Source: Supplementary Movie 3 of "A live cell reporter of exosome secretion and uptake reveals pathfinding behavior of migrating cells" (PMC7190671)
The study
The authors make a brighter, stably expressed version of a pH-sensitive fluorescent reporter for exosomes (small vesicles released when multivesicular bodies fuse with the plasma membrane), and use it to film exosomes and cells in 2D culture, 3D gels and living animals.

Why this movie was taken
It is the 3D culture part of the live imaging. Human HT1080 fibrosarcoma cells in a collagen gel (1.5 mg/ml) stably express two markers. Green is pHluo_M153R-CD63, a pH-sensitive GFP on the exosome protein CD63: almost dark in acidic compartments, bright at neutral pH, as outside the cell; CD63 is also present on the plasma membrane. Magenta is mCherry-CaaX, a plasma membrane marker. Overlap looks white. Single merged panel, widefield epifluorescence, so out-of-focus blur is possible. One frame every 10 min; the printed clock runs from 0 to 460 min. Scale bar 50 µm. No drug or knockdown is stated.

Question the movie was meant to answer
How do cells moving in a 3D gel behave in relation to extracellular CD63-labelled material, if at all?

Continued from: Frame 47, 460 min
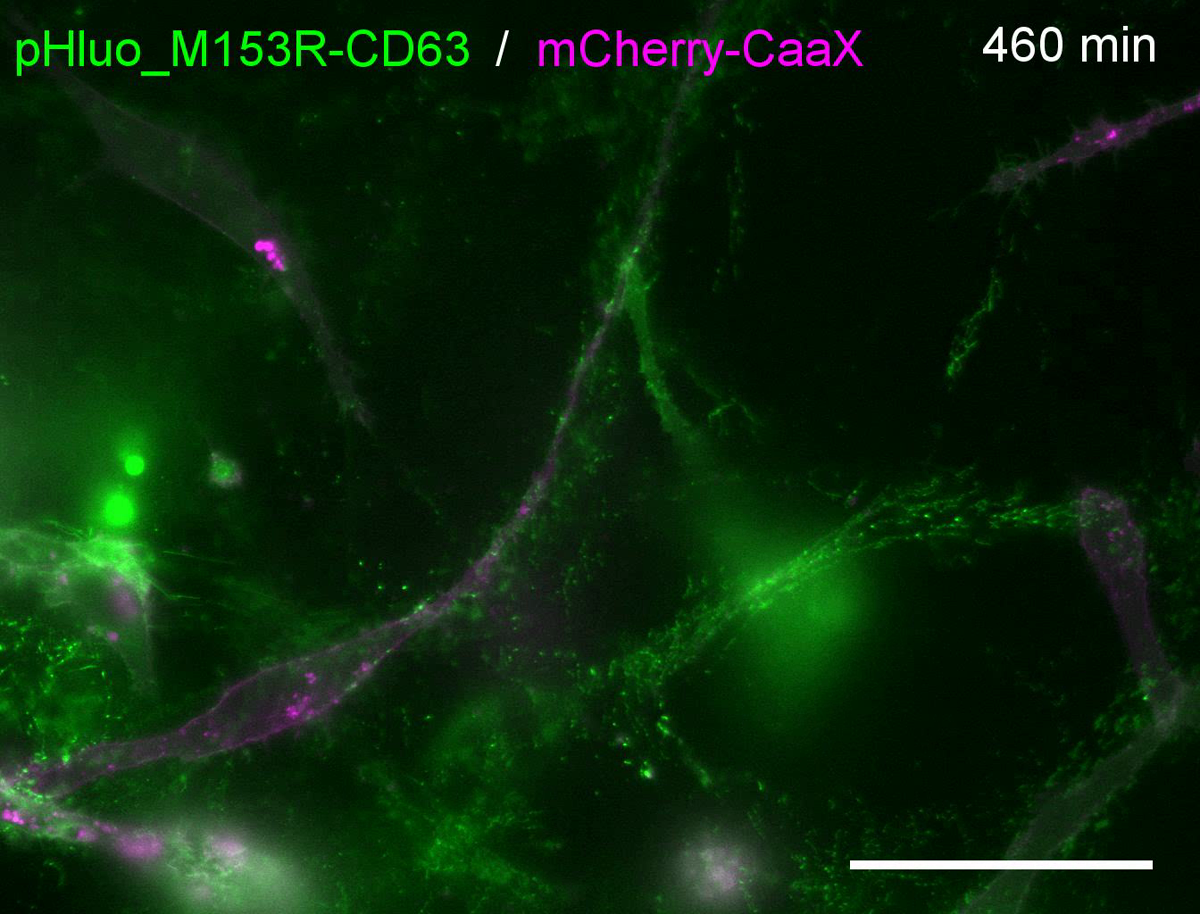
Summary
HT1080 cells cross collagen by extending competing protrusions, keeping those whose adhesions hold, then contracting the body forward and releasing the rear. CD63 reaches the extracellular space on exosomes and probably also on membrane drawn out during retraction.

Bright CD63 deposits were already in the gel at 0 min, and the long and short bundles lasted to 460 min. The leading cell chose between two arms around 80-90 min, moved over a row of puncta, and released its stretched rear by 150 min, leaving CD63-rich fibres. A second, mCherry-bright cell advanced over those fibres. Meanwhile a spindle cell, partly out of focus, moved along the puncta and vacated track of the branched cell's tail (120-240 min). The leader then formed opposing arms (270-340 min), lost one by about 380 min, and retracted beside bright CD63 bodies.

By 460 min the second cell's body lay about 10 µm from where the leader's had been at 280 min, with its long tail along much of the leader's route. From about 260 min another CD63-bright cell at the long bundle extended a process that overlapped this tail by 420 min.

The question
The movie answers it partly. Cells leave CD63-positive material as they retreat (80 and 150 min), move over deposits that were already there, and can take a path another cell used. The clearest case is the leader-second cell pair at 80, 150, 280 and 460 min; the spindle cell on the branched cell's track is a second, blurrier one. Following is not universal: cells bypassed the short bundle and crossed the long one without turning along it (150, 280 and 460 min). Collagen alignment could guide all of them, and some trails may be retraction fibres, so the movie doesn't show that exosomes direct migration. Uptake isn't established, because a punctum that disappears could be quenched, covered, displaced or out of focus; a pH-insensitive red tag on the same CD63 would help tell these apart.

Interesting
1. The leader's rear fibres are CD63-rich and mCherry-poor, and later look beaded. For the same CD63 they carry roughly half the mCherry of the leader's surface, close to the old bundles. CD63 may be sorted into retraction fibres that break into vesicle-like remnants, perhaps related to migrasomes or retractosomes (PMC12408842), or exosomes may coat the fibres, as proposed for HT1080 trails in 2D (PMC4435734). I am fairly confident about the fibres, less so about their source and fate. Fast confocal imaging with TSPAN4 labelling, correlative electron microscopy and blocked exosome secretion could separate the sources.

2. The leader shows more surface CD63 relative to mCherry than the second cell, by about two- to fourfold at 80 and 180 min. This could reflect different secretion or simply unequal expression. The difference is clear, but a link to leadership is speculative. Sorting cells by surface CD63, then tracking mixed cultures with matched expression, would test it.

3. The leader's lower arm collapsed as the second cell approached, around 370-380 min. This could be contact-triggered retraction or failing adhesion; the arm was already thinning by 350-360 min, and one event gives low confidence. Many encounters should be scored in 3D, with laser ablation of the approaching cell and Rho-kinase inhibition.

